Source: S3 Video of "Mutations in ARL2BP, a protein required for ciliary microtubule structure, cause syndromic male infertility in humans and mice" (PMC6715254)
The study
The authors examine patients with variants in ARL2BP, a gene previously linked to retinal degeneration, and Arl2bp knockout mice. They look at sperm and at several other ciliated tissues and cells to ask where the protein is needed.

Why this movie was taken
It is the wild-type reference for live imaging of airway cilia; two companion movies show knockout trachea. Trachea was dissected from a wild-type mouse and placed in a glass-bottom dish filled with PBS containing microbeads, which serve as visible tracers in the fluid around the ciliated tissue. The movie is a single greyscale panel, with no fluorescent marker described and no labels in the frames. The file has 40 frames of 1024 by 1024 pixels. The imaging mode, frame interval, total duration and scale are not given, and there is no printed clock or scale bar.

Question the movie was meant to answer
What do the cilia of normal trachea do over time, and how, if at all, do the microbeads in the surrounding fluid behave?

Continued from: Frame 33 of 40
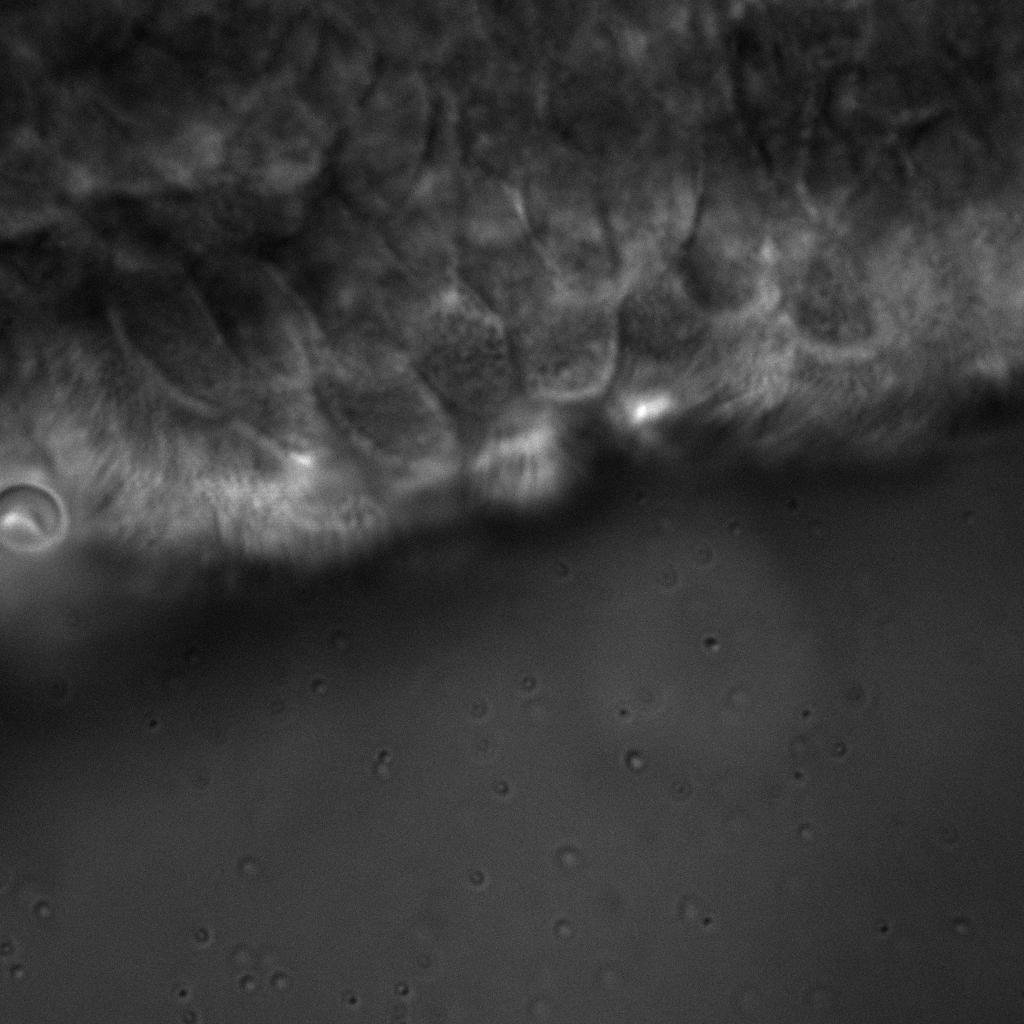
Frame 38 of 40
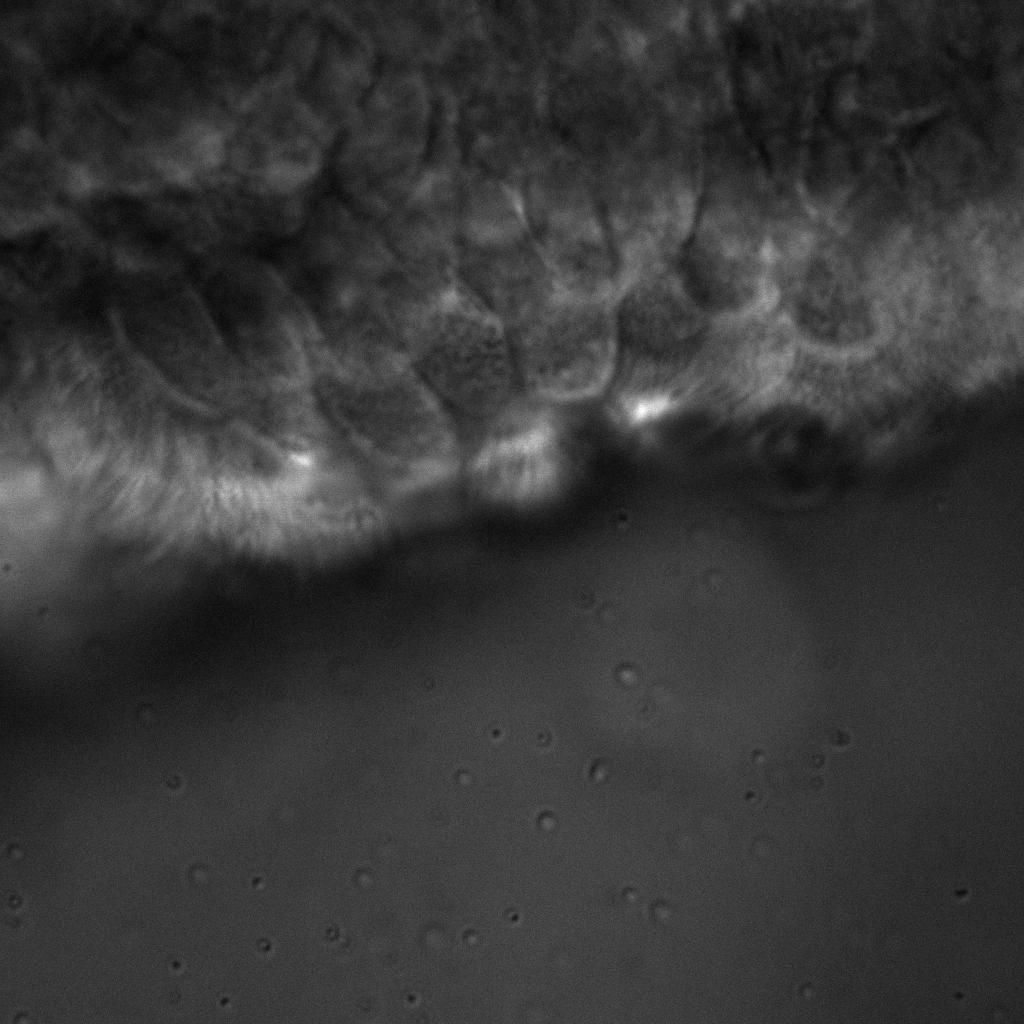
The ciliated cells are now moving a second large body along the fringe across the notch, in the same direction as the first, which left the field by the next frame. The two are distinct: this one had already entered at the far end while the first ring was still in view. The newcomer, a blurred, dark-centred ring, stays at the ciliary tips and moves toward the notch in every step. Two steps of about a quarter of its own width are followed by two of about half, so it speeds up through this interval. It is probably another detached cell or vesicle.

A bead farther out opposite the gap goes the same way in much smaller, uneven steps while edging outward. Both fringes thus carry cargo in one direction, and transport is fastest beside the cilia, as a shared stroke direction would predict. Contact with beating tips could add to fluid drag on the body.

Cilia around the body keep changing arrangement, so its passage does not visibly stop them. The isolated tuft remains still, and the body has not yet reached the gap.

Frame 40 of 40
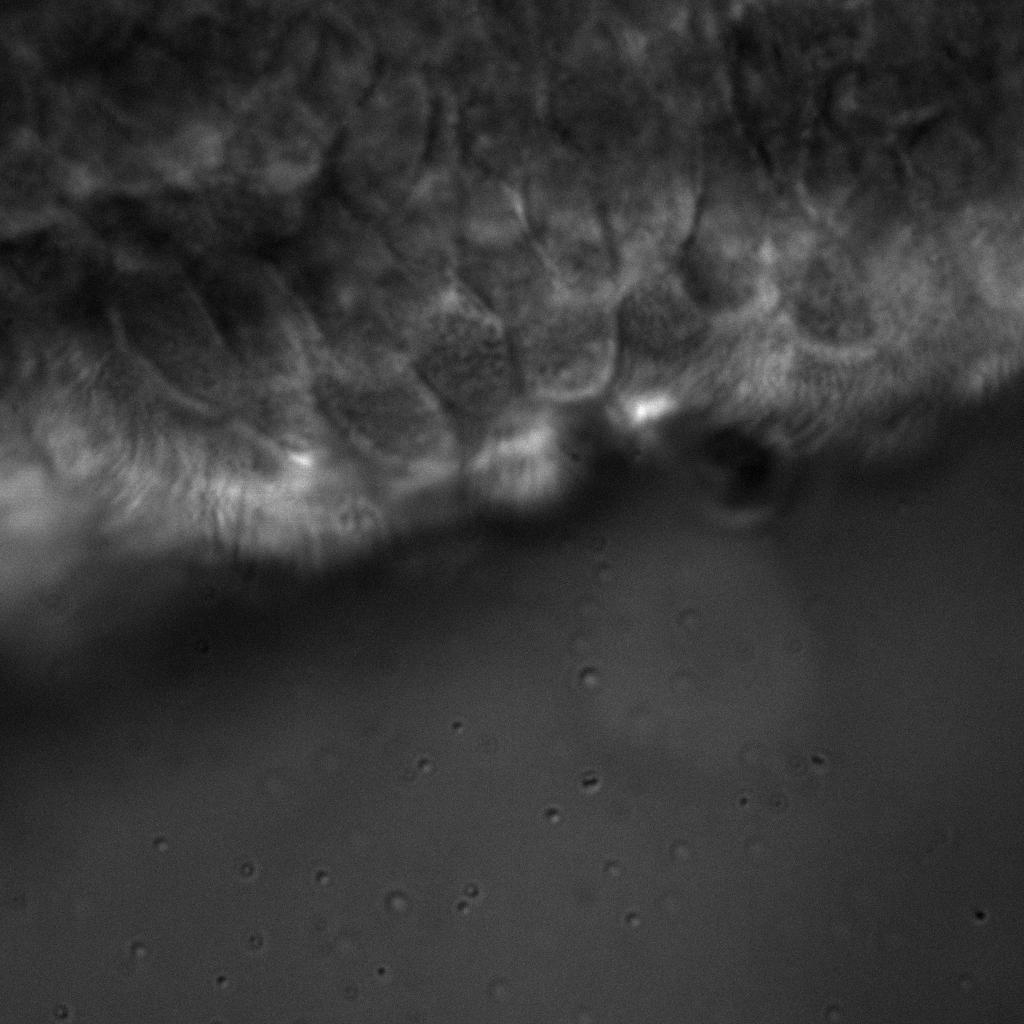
The ciliated cells end the recording still beating and still moving cargo. The second large body advances toward the gap in both steps, by roughly a third and then a quarter of its own width, slower than in the two steps before. It follows the slope of the fringe but now sits slightly clear of the tips. It may be feeling less ciliary drive, or cilia may be holding it back, and its darkening centre suggests a change in depth. It does not reach the gap, so whether the cells can carry it past remains untested.

Behind it, cilia form long oblique strands and then finer, curved ones, so beating continues after its passage. Beads opposite the gap still head toward the larger fringe, while some farther out hardly move. One far out beyond the second fringe shifts outward and slightly the other way, but it had gone toward the notch a frame earlier. Such wavering fits weak flow plus Brownian motion, and no steady return stream is seen.

Across the movie, wild-type cilia thus sustain directional surface transport, with the isolated tuft the motionless exception. Beat frequency and speed cannot be derived without timing and scale.

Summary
The tracheal epithelium works as a surface pump. Dynein-driven doublet sliding is known to bend airway cilia in unequal effective and recovery strokes, and aligned basal bodies give neighbouring cells a shared stroke direction. Here, multiciliated cells flank a notch holding an isolated tuft. From frames 1 to 40 their cilia kept changing lean and grouping while the cell bodies stayed in place, so the cilia, not the tissue, were moving. By frame 6 beads were drifting one way along the epithelium, roughly two to four times faster near the cilia than far out, and by frame 21 new beads were replacing those that left. Bead paths arched around the notch: outward from one fringe, inward to the other. A rounded body crept slowly through the larger fringe, first as a blurred shadow in the opening frames and then in clearer view from about frame 23. It advanced only about a twentieth of its width per frame, then shot ahead in frames 32–33 and left. A second entered the other fringe by frame 29 and moved in the same direction, speeding up to frame 38 and slowing before the gap by frame 40. Distant beads moved little and wavered. The tuft stayed still. Timings are frame numbers only, because the interval is unknown.

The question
Normal tracheal cilia stay motile throughout the recording, and the beads move with a sustained, mainly one-way flow along the epithelium. The movie answers clearly that motion and transport exist: the ciliary pattern is largely replaced from each frame to the next, while cell bodies and tuft keep theirs, and nearly all beads near the tissue share one direction. The large bodies agree. That cilia cause the flow is strongly suggested by the faster transport near the fringe, but background convection is not excluded without a control. The movie answers only partly how the cilia beat: stroke shape, frequency, metachrony and speed are unresolved. It cannot show whether ARL2BP is needed. The knockout movies are described as having some uncoordinated or immotile tufts with beads still moved one way; a still tuft in this wild type warns that one immotile patch is not by itself a knockout effect.

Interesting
1. The isolated tuft keeps its shape as faithfully as the cell bodies while cilia on both sides move. It may be damaged or immotile cilia, or trapped material. I am confident that it is still, but unsure what it is. High-speed imaging through focus, then acetylated tubulin and viability staining, would tell.

2. The first large body crept for some thirty frames, several times slower than beads beside it, then jumped ahead as it came into sharp focus. Ciliary or mucus contact may hold cargo and then release it, although a change in depth could carry it into faster fluid. My confidence is high in the motion and low to moderate in the cause. Fast three-dimensional tracking of large, inert beads, with and without mucus removal, would test it; membrane and DNA dyes would show whether the bodies are shed cells.

3. Bead paths bend outward at the notch and inward beyond it. Unciliated patches may deflect flow without stopping it, or the dish may impose recirculation, though no steady return stream appears in view. My confidence in the path is high, and in its cause low. Velocity maps around several gaps, repeated after arresting the cilia and in a larger chamber, would separate these explanations.

